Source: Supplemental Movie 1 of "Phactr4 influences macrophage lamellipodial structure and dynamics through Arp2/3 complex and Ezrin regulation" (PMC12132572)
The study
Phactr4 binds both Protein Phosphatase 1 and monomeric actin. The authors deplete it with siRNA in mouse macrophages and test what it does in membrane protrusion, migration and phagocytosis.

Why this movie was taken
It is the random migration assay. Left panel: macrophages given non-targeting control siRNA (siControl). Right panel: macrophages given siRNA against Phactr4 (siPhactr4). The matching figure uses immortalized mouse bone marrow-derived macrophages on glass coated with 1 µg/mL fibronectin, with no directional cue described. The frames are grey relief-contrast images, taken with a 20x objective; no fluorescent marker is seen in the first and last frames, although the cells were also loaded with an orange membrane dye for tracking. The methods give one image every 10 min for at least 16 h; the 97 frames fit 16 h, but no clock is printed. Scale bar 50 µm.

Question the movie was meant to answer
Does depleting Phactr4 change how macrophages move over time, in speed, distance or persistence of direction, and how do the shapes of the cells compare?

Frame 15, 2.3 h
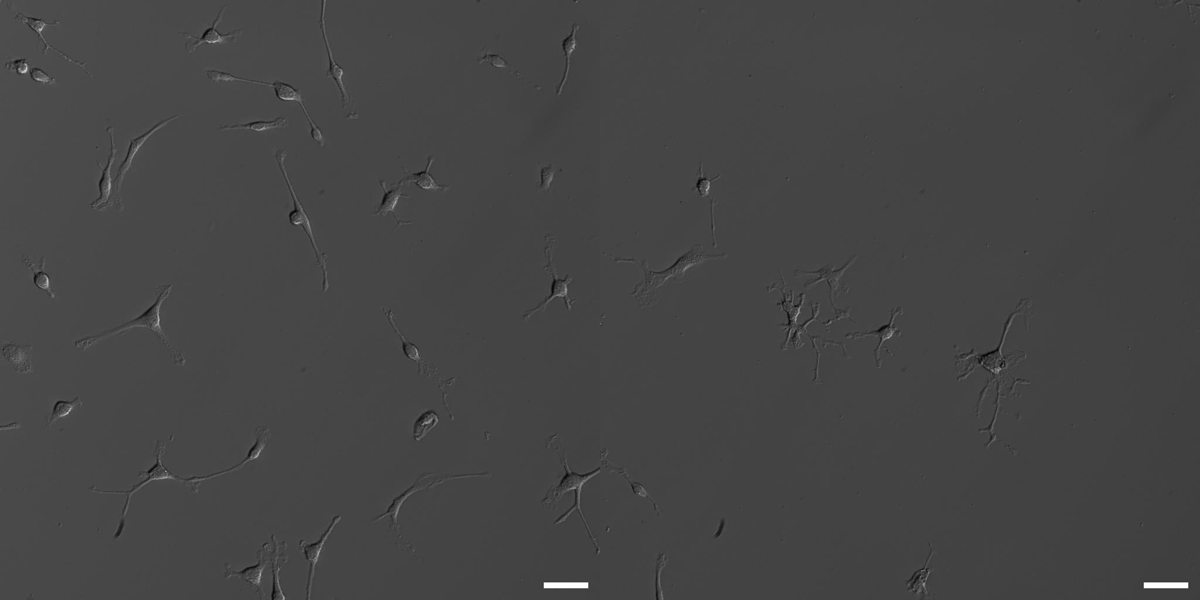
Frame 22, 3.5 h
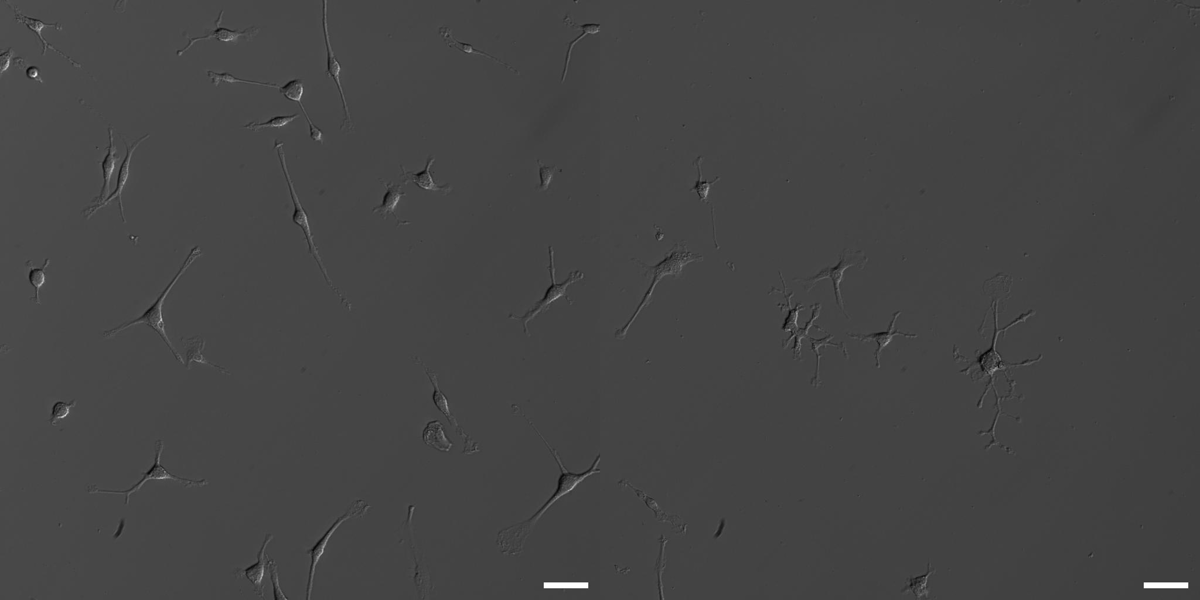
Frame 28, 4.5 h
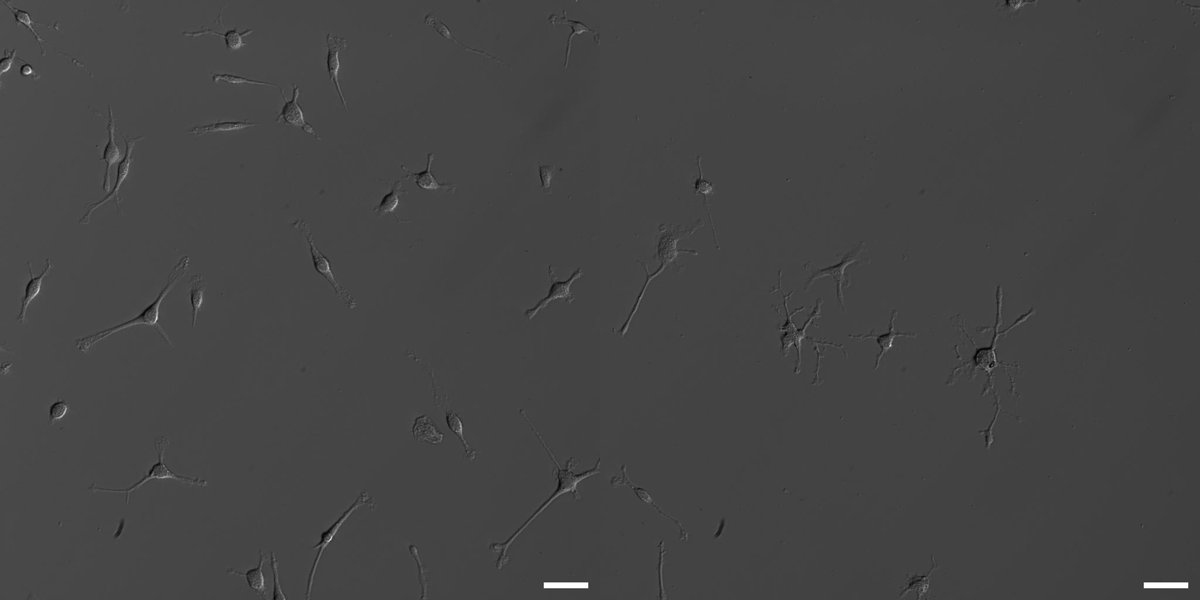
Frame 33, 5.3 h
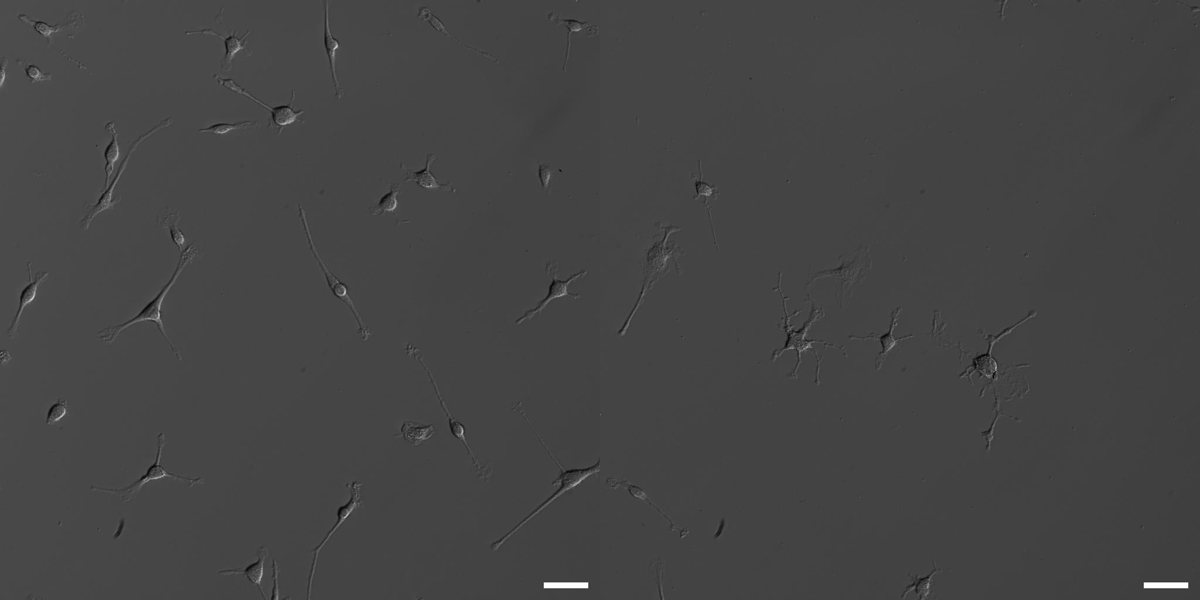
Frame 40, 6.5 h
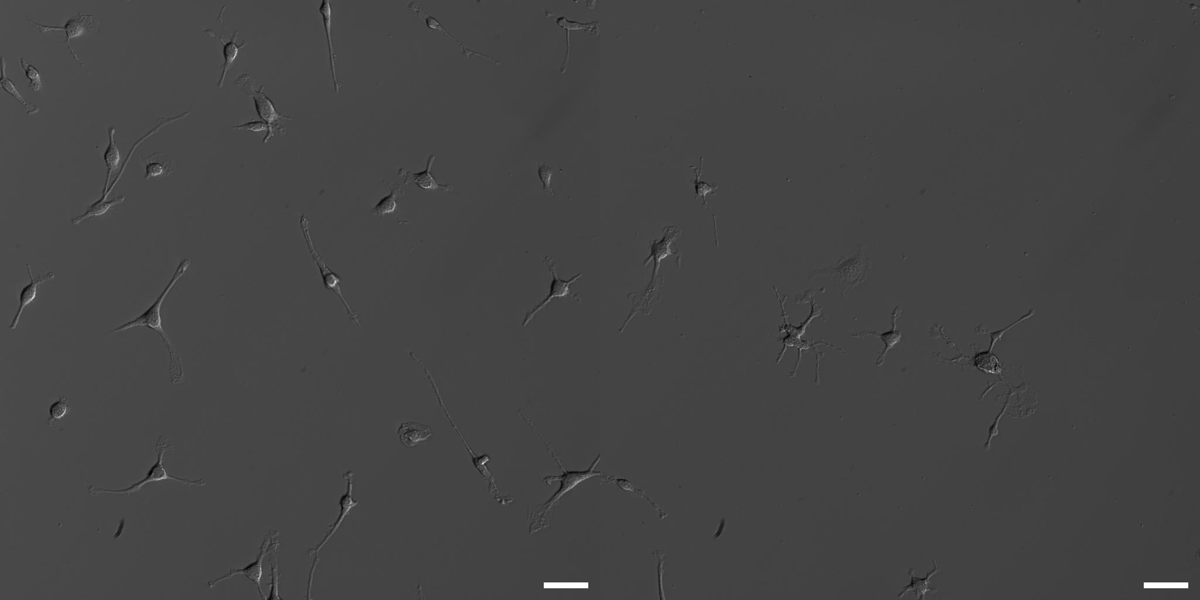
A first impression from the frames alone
Branches form as the remains of fronts that left the cell body behind. Thin, broad sheets form next to the body and move outward some 70-80 µm (1.7-2.3 h, 2.8-3.5 h), leaving a straight stalk. Later sheets narrow or split into arms (9.3-10.0 h, 10.7-11.5 h). The branched shape may therefore be a record of failed fronts, not direct growth of thin arms. Inference: the front is poorly coupled to the body, so one defect could explain both branching and slow travel.

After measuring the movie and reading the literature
Spreading sheets thin into arms in one macrophage
In one large Phactr4-depleted macrophage, broad thin sheets repeatedly push out while the cell body mostly stays put, and some of them shrink into arms; a control cell makes stalks the same way, so this is not shown to be caused by losing Phactr4.

A macrophage crawls by extending a flat sheet and drawing its body after it. The first reader saw sheets leave the body of one large Phactr4-depleted cell and stalks remain. In that one cell this is real. In 4 of 4 events measured the front travelled to 73-121 µm from the body centre while the body stayed within about 10-13 µm or, once, moved 20-30 µm elsewhere; behind the front the sheet narrowed to a stalk or broke into arms.

How many arms start this way is less certain. At a ring 31 µm from the body, 8 of 12 new arms (7 of 11 if two belong to one sheet) had a wide region around their onset, but at 43 and 54 µm only 4 of 11 and 2 of 6 did. The width limit was chosen afterwards, and images come every 10 min. Sheets are one route to an arm; that they are the main route is not established.

The inference that the front is poorly coupled to the body because of the knockdown is not supported. In a three-armed control cell 3 of 3 measured sheets advanced to about 92-119 µm with body shifts of about 11 µm or less, leaving stalks. The focal body also follows a later front by about 50 µm, its old arms becoming tethers. The reader's refuting condition, control sheets leaving stalks, is met in one control cell; whether equally often was not measurable, because the census missed those control events.

The focal cell differs from five slow control cells in direction: it used every angle, with 5.7 occupied arcs at once, against 38-60% and 1.7-3.1. But only 1 of 3 depleted cells measured stands out; the other two largely overlap controls. Cell size, partial knockdown and ordinary variation remain open. Mechanism was not tested.

The source paper reports branched protrusions, multiple fronts and slower, less persistent movement, without tracing arms to sheets in the parts read; Sup. Fig. 2A shows sheets at 1 h and mostly arms by 3-6 h, unremarked. Figs 4 and 5 and Sup. Figs 1, 3 and 5 were not opened as images. The nearest opened paper, PMC4848558, summarises branching of RhoA/RhoB-deficient macrophages through failed lamellipodial retraction; neurons also branch from lamellipodia (PMC8714070). What is left is a new instance of a known kind. The deciding test is to score arm origin and sheet start direction blind, in many cells of both conditions, at 10-30 s intervals.

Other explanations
1. Weak front-body coupling from Phactr4 loss, explaining both branching and slow travel (about 10%). For: 4 events without following. Against: 3 of 3 events in control A are alike; the focal body follows a front at frames 81-97. The 'one defect' link is untested.
2. Poor withdrawal of old arms (about 20%, probably contributes). For: arms coexist for hours; known after RhoA/RhoB loss. Against: event 2's stalk retracts in about 1 h; one-hour angular overlap is 0.54 in the focal cell and 0.64-0.82 in controls A-C (0.36 and 0.49 in D and E), a check.
3. Large or multinucleate cell, whatever the siRNA (about 30%, can coexist). For: focal cell is an outlier among 3. Against: branched siPh4 cells are common in Fig. 1D and media-2. Nuclei cannot be counted here.
4. Direct thin growth for a large share of arms (about 30%, can coexist). For: 4 of 12, 7 of 11 and 4 of 6 onsets at the three rings lack a wide precursor. Against: visual sequences; 10-min sampling and merging arms limit the test.
5. Focus or compression artefact (under 2%): edges move coherently over several frames.
Not exclusive.

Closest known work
Nearest opened: PMC4848558, which summarises Königs et al. 2014 (PMC4215254, not openable): macrophages lacking RhoA and RhoB are highly branched in random migration, largely from impaired lamellipodial retraction. Same: branches as unretracted lamellipodia in macrophages. Differs: Rho loss; body velocity rises, but falls in siPhactr4 cells. Left as new: only the sequence in a Phactr4-depleted cell and its presence in a control cell.
PMC8714070 (opened): hippocampal neurons imaged every 10 min; branches from lamellipodia are classed and are prone to collapse. Same: sheet-to-branch origin. Differs: neurons.
PMC7265309 (opened): dendritic cells entangle when competing protrusions fail to retract (microtubule/Lfc). Differs: confinement, chemokine.
PMC12402336 (opened in part): branched pseudopods in infected macrophages. Differs: bacterial trigger; no sheet-remnant account in the passages read.
PMC3914813 (listing only): transient lamellipodia arise in all directions. The Phactr4 neural-crest study (source ref. 13) was not opened.

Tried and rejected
Correction: my first draft said the outer rings showed the same tendency; by the same criterion they do not (4 of 11 and 2 of 6 against 8 of 12). Census as a between-condition test: rejected. Control cells A-D gave 0 of 2, 0 of 5 and 1 of 5 wide-precursor onsets at the three rings, the small siPhactr4 cell 0 of 2, 0 of 1 and no onsets; but the census misses control A's plainly visible upper-sheet cycles, so its zeros carry no weight. Panel-wide mask: picked up compression ghosts. Knockdown-specific uncoupling: control A does the same. Longer arm lifetime: not supported. 100x movies as a fast origin test: too short.

